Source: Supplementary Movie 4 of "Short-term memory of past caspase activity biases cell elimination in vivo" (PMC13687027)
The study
The authors use live imaging and optogenetics in the Drosophila pupal notum, a single-layer epithelium on the back of the thorax, to study how effector caspase activity relates to whether a cell dies and is extruded.

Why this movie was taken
It is a control experiment with strong, global and prolonged activation of optoDronc, a blue-light-activated caspase-9 (Dronc fused to CRY2, here without a GFP tag). The pupa is about 20 h after pupal formation. optoDronc and the effector caspase sensor GC3Ai are both driven by pnr-Gal4, in a broad band covering most of the notum. The 488 nm laser both activates optoDronc and images GC3Ai, at every time point. Left panel: E-cad::mKate (grey), marking apical cell junctions. Middle: GC3Ai (grey), a GFP-based sensor that becomes fluorescent when cleaved by effector caspases; the activated sensor is stable, so signal accumulates. Right: merge (E-cad magenta, GC3Ai green). Local z-projections of 22 slices, one every 2 min, clock 0 to 58 min. Anterior left, posterior right. Scale bar 50 µm.

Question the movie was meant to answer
How does the GC3Ai signal behave over time during continuous optoDronc activation, and how do different regions of the tissue compare?

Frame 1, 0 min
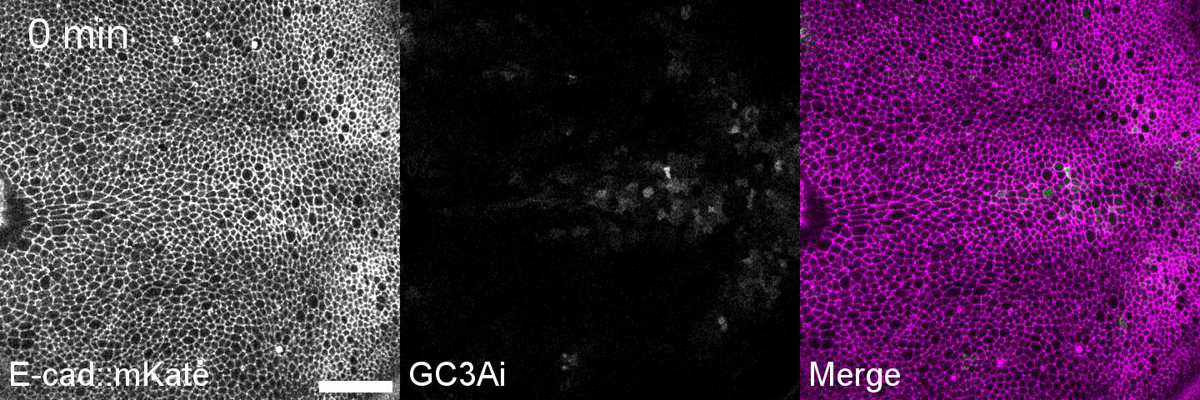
The notum is a single-layer epithelium whose cells are held together by apical E-cadherin junctions. Normally, Dronc is activated on the Apaf-1 (Dark) apoptosome and cleaves effector caspases such as Drice and Dcp-1. In the pupal notum these act before extrusion, and other work shows that many cells, especially near the midline, switch them on, with some surviving. Here blue light clusters CRY2-fused Dronc, bypassing upstream signals across the pnr domain. The experiment therefore asks whether cells given a similar initiator push respond alike, in effector activity and in fate.

At 0 min the epithelium is intact: E-cad outlines a continuous mosaic without gaps, with cells near the anterior midline drawn out along the anterior-posterior axis. Scattered large, rounded outlines are probably cells in mitosis. Effector caspase activity is already uneven. Weak GC3Ai fills groups of cells along the posterior midline and in posterior patches, while most of the tissue is dark. Because cleaved GC3Ai needs time to become fluorescent, this signal must largely predate the first scan, reflecting endogenous activity or perhaps optoDronc leakiness; patchy sensor expression could also contribute. One small, very bright, compact body near the midline is probably a dying cell or apoptotic fragment.

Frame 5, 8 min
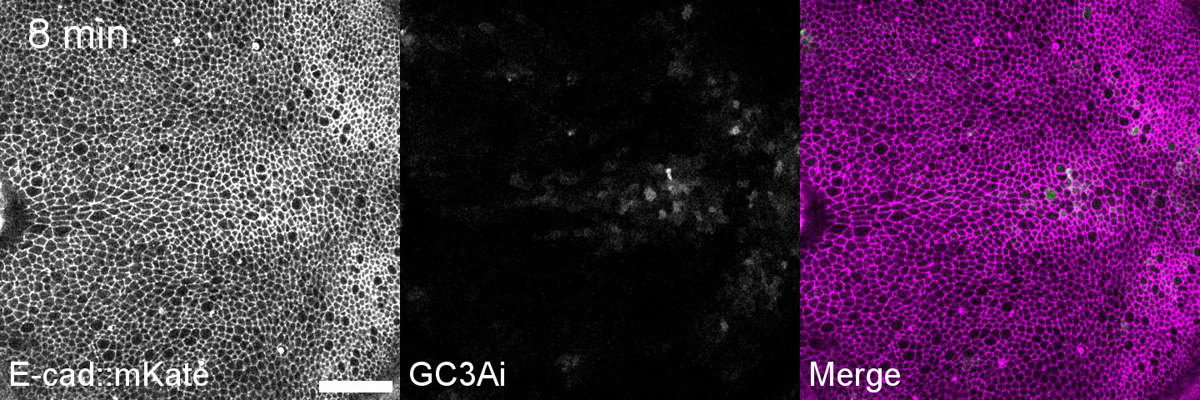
The optoDronc push has not yet produced a tissue-wide effector response. The posterior midline still carries most of the GC3Ai signal and most of the notum stays dark, with changes in the faint patches barely above frame-to-frame flicker. Clustered Dronc must first cleave Drice and Dcp-1, and cleaved sensor must then become fluorescent, so activity may already be rising unseen. This persistence supports the earlier reading that the starting pattern mostly predates the scan.

A few individual cells do change: one small cell lateral to the midline roughly doubles its peak signal over these 8 min, and a cell among the posterior-lateral patches brightens by about a quarter. So soon after the first scan, these could be endogenous activations or early optoDronc responders.

E-cad junctions remain continuous, with no wave of apical constriction or extrusion. The GC3Ai-positive round midline cell also stays in place, so detectable effector activity has not led to its immediate loss. The very bright compact body persists too, consistent with a slowly cleared dying cell or fragment.

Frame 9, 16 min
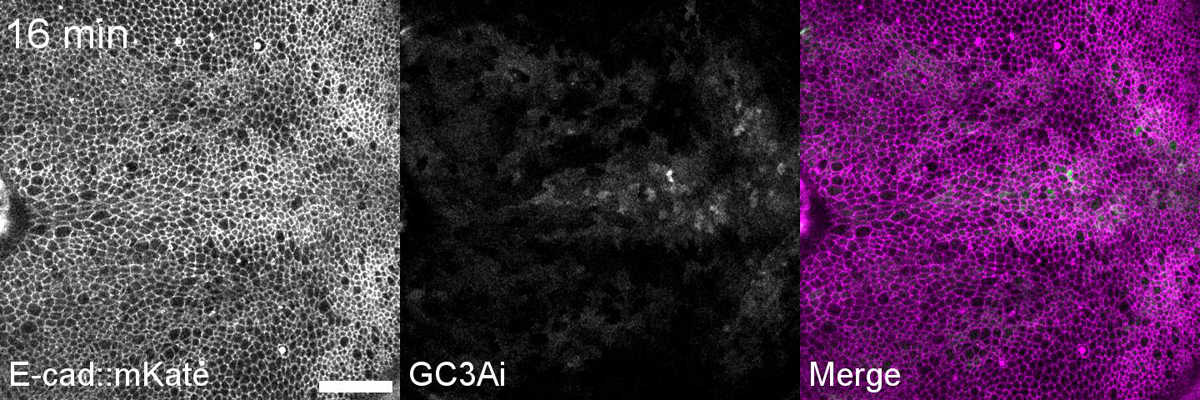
The prolonged optoDronc push is now probably producing a broad effector caspase response. GC3Ai is first detectably higher in anterolateral tissue at 10 min, rises across the domain by 12 min and strengthens to 16 min. Distant regions brighten over the same few minutes, which fits parallel activation by light better than spread from dying cells. The delay probably combines Dronc clustering, effector cleavage and sensor maturation.

The posterior midline stays ahead largely because it started higher: one anterolateral side gains almost as much signal, though the other gains less than half as much. Patches on both sides of the midline remain dark, some with abrupt borders; lower effector activity or uneven optoDronc or sensor expression could explain them. A compact bright cluster appears in lateral tissue by 12 min, probably a cell fragmenting.

Junctions stay continuous, with no mass extrusion, but E-cad outlines in anterolateral tissue have already lost about a fifth of their contrast. The round GC3Ai-positive midline cell narrows at 10 min and by 16 min has become two adjacent positive profiles, and a second weakly positive round cell nearby does the same. Both probably divided, so this level of effector activity does not block mitosis; shrinkage at cytokinesis is easily mistaken for extrusion (PMC10323232).

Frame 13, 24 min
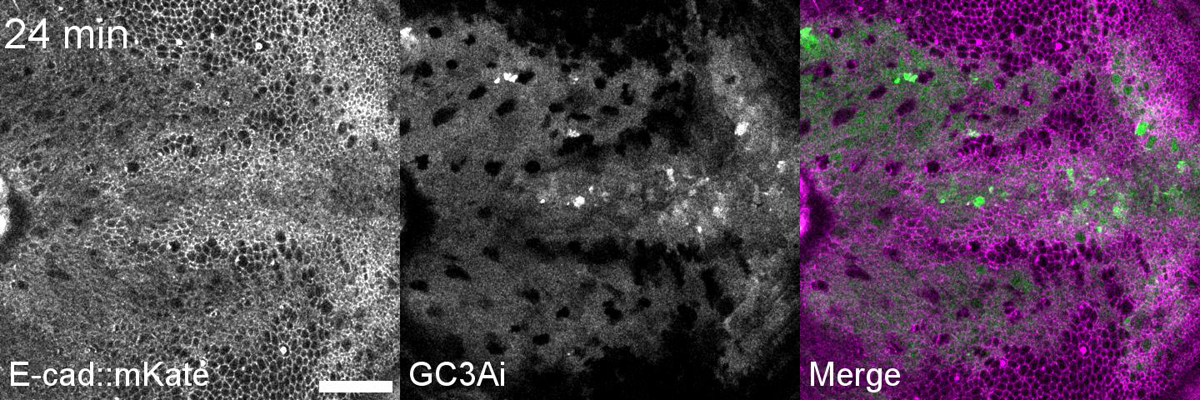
The effector caspase response has now spread through most of the anterior and lateral tissue, probably because Drice and Dcp-1 keep cleaving sensor as optoDronc stays clustered. One anterolateral side nearly matches the diffuse GC3Ai of the posterior midline, while the other side and the anterior midline lag by about a quarter; the posterior midline also has more bright individual cells. Patches beside the midline stay dark. So do single cells spaced in rows, several holding paired profiles with a bright E-cad spot, as expected of sensory-organ lineages, whose precursors divide from about 16.5 h (PMC8933001). Low optoDronc or sensor expression, or real caspase resistance, could explain either group. The dark far-lateral borders probably lie outside strong pnr expression.

The epithelium is also losing its junctional pattern. In anterolateral tissue E-cad outlines have lost about half their contrast since 8 min, and somewhat less at the posterior midline, while GC3Ai-negative borders and dark patches keep crisp outlines. This match argues against a general focus or light effect and suggests junction remodelling, or active cells leaving the projected layer. The dark cells beside the midline enlarge, the biggest roughly doubling in apical area by 20 min, as if active neighbours contract and stretch them. Compact, very bright clusters also appear near the midline by 22 min, probably dying cells fragmenting, but the sheet shows no open gaps.

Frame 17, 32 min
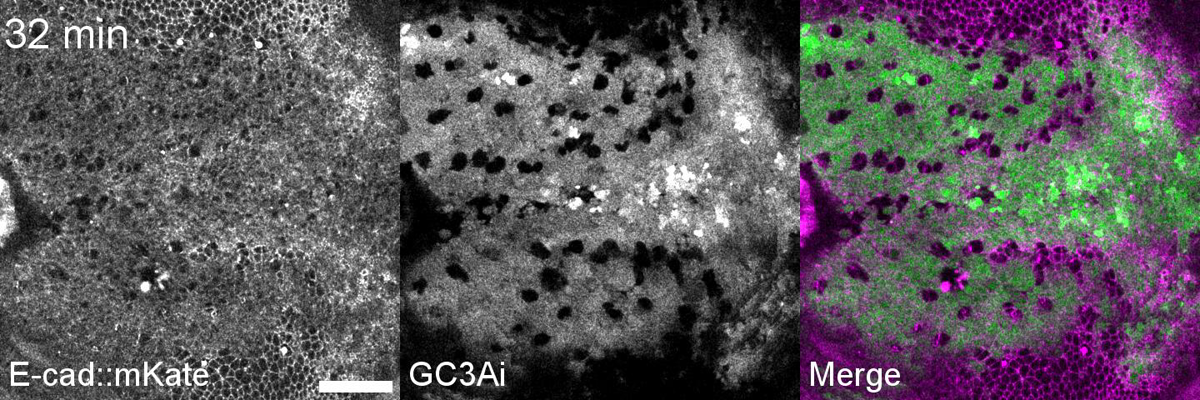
Effector caspase activity is now nearly tissue-wide within the pnr domain, and the epithelium is losing its organisation. The diffuse GC3Ai signal keeps climbing anteriorly and laterally, and steepest at the posterior midline, where many cells brighten sharply between 24 and 30 min, so this region again leads. Its cells may have been closer to the activation threshold, consistent with their early endogenous signal. One posterior-lateral margin dims at 32 min after brightening at 28 to 30 min; stable sensor should not fade so fast, so the projected plane has probably shifted there.

Much of the dark tissue beside the midline on one side fills with GC3Ai between 26 and 30 min, so those cells carried sensor and responded late rather than not at all. The matching row on the other side is only partly filled. Isolated rounded cells remain dark.

Junction loss follows the same order: E-cad outlines are indistinct wherever GC3Ai rose early, the newly filled patch loses its outlines as it brightens, and the late row and the tissue outside the domain stay crisp. Normal notum extrusions concentrate E-cad as cells constrict (PMC9233712), so this mass response looks different. Along the anterior midline, ragged dark gaps open from about 28 min and GC3Ai-positive cells begin to round. A lateral spot also darkens, with bright E-cad bodies at 32 min; it could be a first tear or objects at another depth.

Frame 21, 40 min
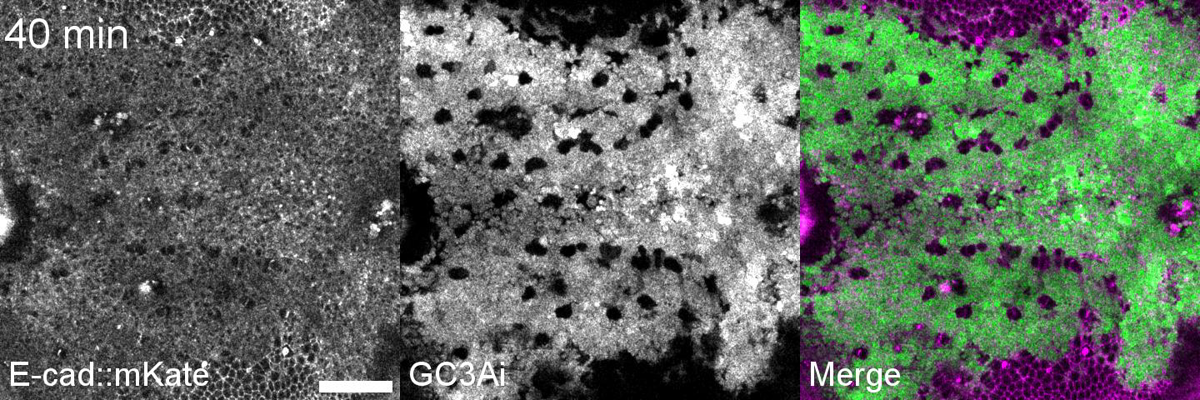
Effector caspase activity continues to climb across the pnr domain, and the tissue now looks to be breaking into separate cells or fragments. The posterior midline loses its lead: posterior-lateral tissue matches it by 34 min and exceeds it from 36 min, while its brightest clusters break into granules. One anterolateral side also comes close, but the anterior midline stalls at about half the posterior midline's signal. There, GC3Ai-positive cells round up over a widening area with dark gaps between them, as expected if adhesion is failing and cells are blebbing or fragmenting. Lower sensor or optoDronc expression, or cells sinking, could explain the stall. The last row of dark cells beside the midline now partly fills, losing its crisp E-cad outlines.

Dark spots with bright E-cad bodies appear at the posterior midline from 34 to 36 min and anterolaterally at 40 min. At the lateral spot, bodies and darkness fade together at 38 min and return at 40 min. Such reversals fit objects at another depth pulling the projected plane away from the sheet at least as well as tears. One lateral margin likewise vanishes at 38 min and is back at 40 min.

About four-fifths of the spaced dark cells remain GC3Ai-negative amid strongly active neighbours, and tissue outside the domain keeps crisp junctions, arguing against general light damage.

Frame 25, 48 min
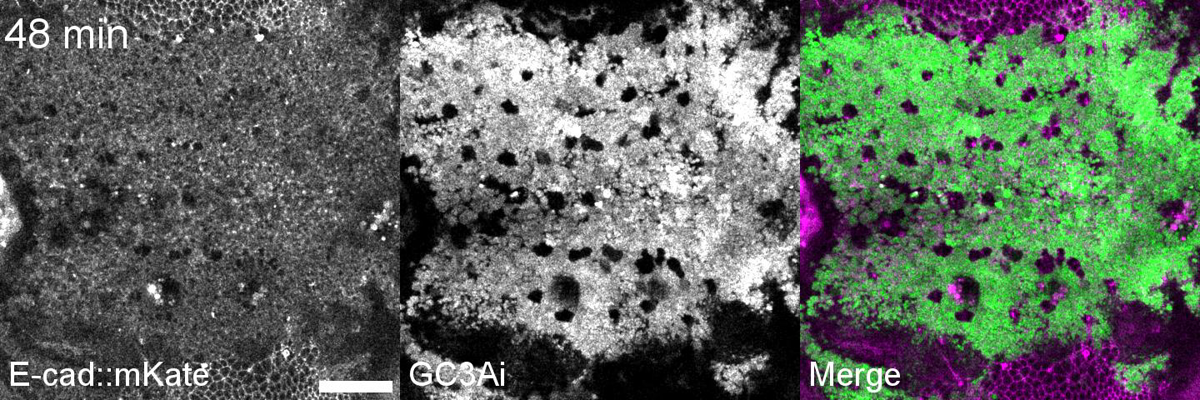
The dying epithelium keeps losing cohesion while its effector caspase signal levels off. GC3Ai barely changes at the posterior midline and rises by roughly a fifth to a third through much of the lateral tissue, so one anterolateral side and the mid-lateral tissue now match the midline. Posterior-lateral tissue on one side stays brightest, and only there is much of the display clipped, so the levelling elsewhere is not display saturation; sensor used up, or activity falling in dying cells, could produce it. The anterior midline remains at about half. Regions beside the midline therefore differed mainly in timing, but the anterior midline also differs in level.

On one lateral side, a broad GC3Ai-dark strip cuts into strongly positive tissue by 48 min, leaving an island beyond it. Hazy E-cad without cell outlines fills the strip. The same margin disappeared at 38 min and returned two minutes later, so the projected plane has probably left the sheet here rather than the cells having detached.

Anterior midline cells round up further between widening gaps, and compact, very bright bodies appear there at 46 min. The anterolateral dark spot fills by 44 min, while the posterior and lateral ones come and go with their E-cad bodies. About two-thirds of the spaced dark cells are still GC3Ai-negative; the others fill in, or are hidden by positive neighbours, mostly on one anterolateral side.

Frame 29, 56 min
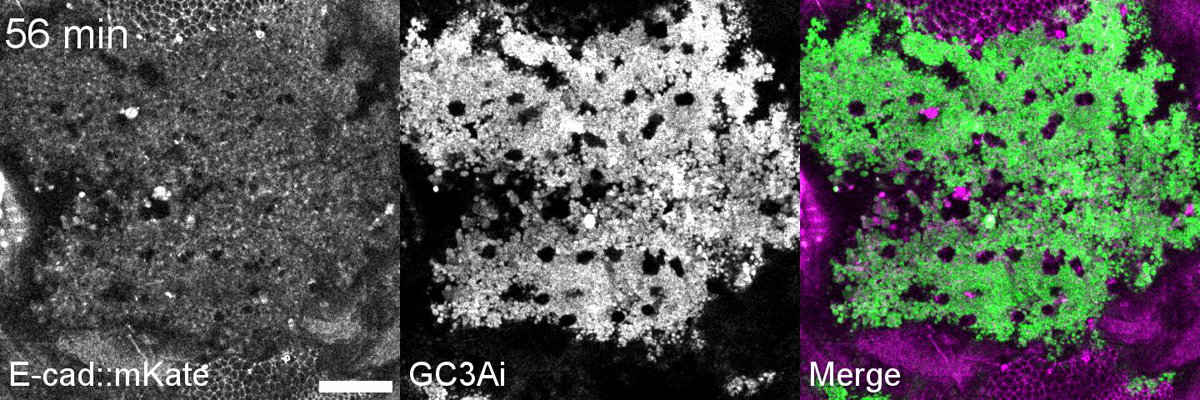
The dying epithelium is now disintegrating rather than raising its effector activity further. GC3Ai stays on its plateau in the central and mid-lateral sheet, but the anterior midline falls far below it as cells there thin out. Much of the lateral strip is GC3Ai-positive again at 50 min, as expected of tissue moving in and out of the projection. From 52 min, however, the posterior and lateral margins retreat on both sides, so that the GC3Ai-positive area falls by about a fifth between 50 and 56 min. By 56 min the edges are ragged and shed rounded cells or fragments, consistent with failed adhesion and contraction of the dying sheet. Part of this loss lies in the margin that has already come and gone, and hazy E-cad without cell outlines fills it, so a shift in plane probably exaggerates the retreat.

The anterior midline gap widens into a wedge holding scattered round GC3Ai-positive cells and bright E-cad bodies. One dark hole there persists from 52 min, unlike the transient spots elsewhere, and so is better evidence of a real opening. Death in so many neighbours at once probably leaves too few competent cells to close the gaps, as they would around a single extrusion. About half of the spaced dark cells remain GC3Ai-negative, and cells outside the domain keep crisp junctions.

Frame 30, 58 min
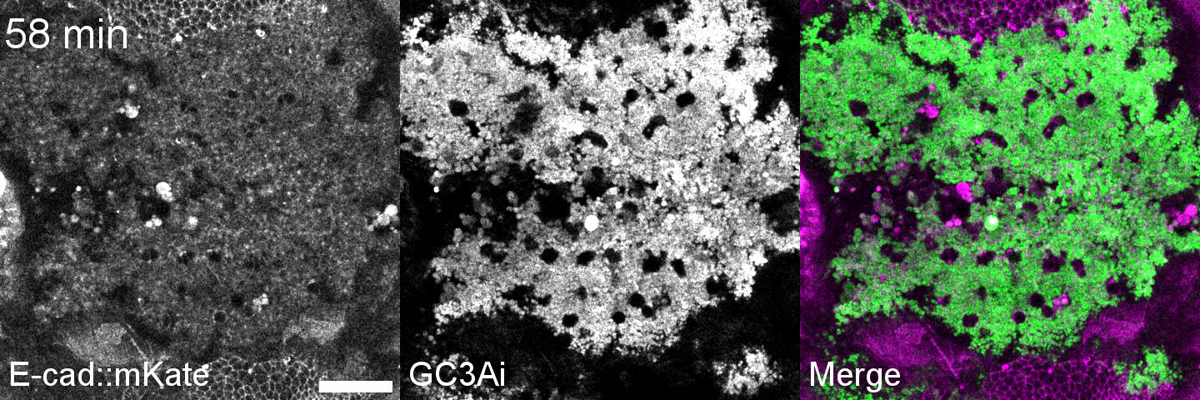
By 58 min the effector caspase response is at its observed plateau through most of the sheet, and cell rounding, fragmentation and weakened cohesion dominate instead. The anterior midline wedge stays open around loose, rounded GC3Ai-positive cells that are much dimmer than the rest of the sheet. More E-cad bodies appear in it. A GC3Ai-dark spot deepens at the posterior midline and another in anterolateral tissue, each beside an E-cad cluster; because such spots have come and gone with their bodies, these may be objects at another depth rather than new holes.

The posterior-lateral margins on both sides partly regain signal, so the GC3Ai-positive area recovers by about 3% after its earlier fall; loose cells moving and changes in the projected plane probably both contribute. A GC3Ai-positive island remains beyond the posterior-lateral edge.

About half of the spaced dark cells are still GC3Ai-negative, whether from caspase resistance or weak expression, but few persist on one anterolateral side. Neighbours outside the domain keep crisp junctions. Overall, the posterior midline lost its early lead as most of the domain converged on high signal, so strong, sustained Dronc activation probably overwhelms most regional differences in sensitivity. The anterior midline is the exception, through weaker expression, weaker activation or loss of cells from the plane.

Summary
Light-clustered Dronc should activate Drice and Dcp-1, which cleave GC3Ai into a stable fluorescent reporter of accumulated effector activity. At 0 min the epithelium is intact, and weak GC3Ai is concentrated at the posterior midline; the paper's movie without optoDronc also shows midline and posterior signal, so endogenous activity probably explains it. Distant regions brighten together from 10 to 12 min, as expected of parallel activation rather than spread from dying cells. Two GC3Ai-positive cells nevertheless appear to divide by 16 min. By 24 min most anterior and lateral cells are positive, and E-cad outlines there have lost about half their contrast. By 32 min many late-responding patches have filled and are losing their outlines in turn. From 40 to 48 min GC3Ai approaches a plateau while cells round up and gaps widen along the anterior midline. By 58 min the sheet is a ragged mass of rounded cells or fragments with an open anterior midline wedge. Cells outside the domain keep crisp junctions, arguing against general light damage. Simultaneous death apparently overwhelms the gap closure that normally accompanies single extrusions.

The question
Under continuous optoDronc activation, GC3Ai rises after a lag of about 10 min, climbs through most of the pnr domain, then levels off, at about 40 min at the posterior midline and 44 to 52 min laterally. The posterior midline starts ahead (0, 16 min) and still has the brightest cells at 32 min, but posterior-lateral tissue passes it by 36 min. Early on, one anterolateral side gains almost as much signal as the posterior midline, so much of that lead is inherited. Most regions differ mainly in timing and converge, apart from spaced negative cells and the anterior midline, which stalls near half the posterior midline's level from about 32 min and then loses cells. The movie answers the time course clearly but regional sensitivity only partly: starting signal differs, expression is not measured and the projected plane shifts at the margins. Display saturation affects mainly one posterior-lateral region, so the plateau elsewhere more likely reflects exhausted sensor, falling activity or loss of cells. Ratiometric regional traces would help.

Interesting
First, row-forming cells stay GC3Ai-negative among positive neighbours, about half of those tracked from 30 min lasting to 58 min. Paired profiles with bright E-cad spots suggest sensory-organ lineages. They may resist caspases, or express little optoDronc or sensor. I am confident of the pattern, less so of identity, not of cause. A neuralized reporter plus a pnr-driven red protein would separate these.

Second, E-cad outlines dissolve in the order in which GC3Ai rises, before widespread gaps. Single notum extrusions instead concentrate E-cad (PMC9233712). DrICE cleaves Armadillo, and resistant Armadillo delays E-cadherin removal in embryos (PMC2657781), so that could release adhesion here; loss of the focal plane is less likely, since neighbours stay crisp, but possible. Moderately confident. Expressing p35 or cleavage-resistant Armadillo, and examining full z-stacks, would test this.

Third, rounded bodies bright for E-cad::mKate but largely GC3Ai-negative sit in dark spots (32, 36, 40, 58 min), and at three sites body and darkness come and go together within minutes. They may lie at another depth and draw the projection off the sheet, so those spots need not be tears. They could be debris or haemocytes holding engulfed junctions; this is speculative. Full z-stacks and a haemocyte marker would test it.

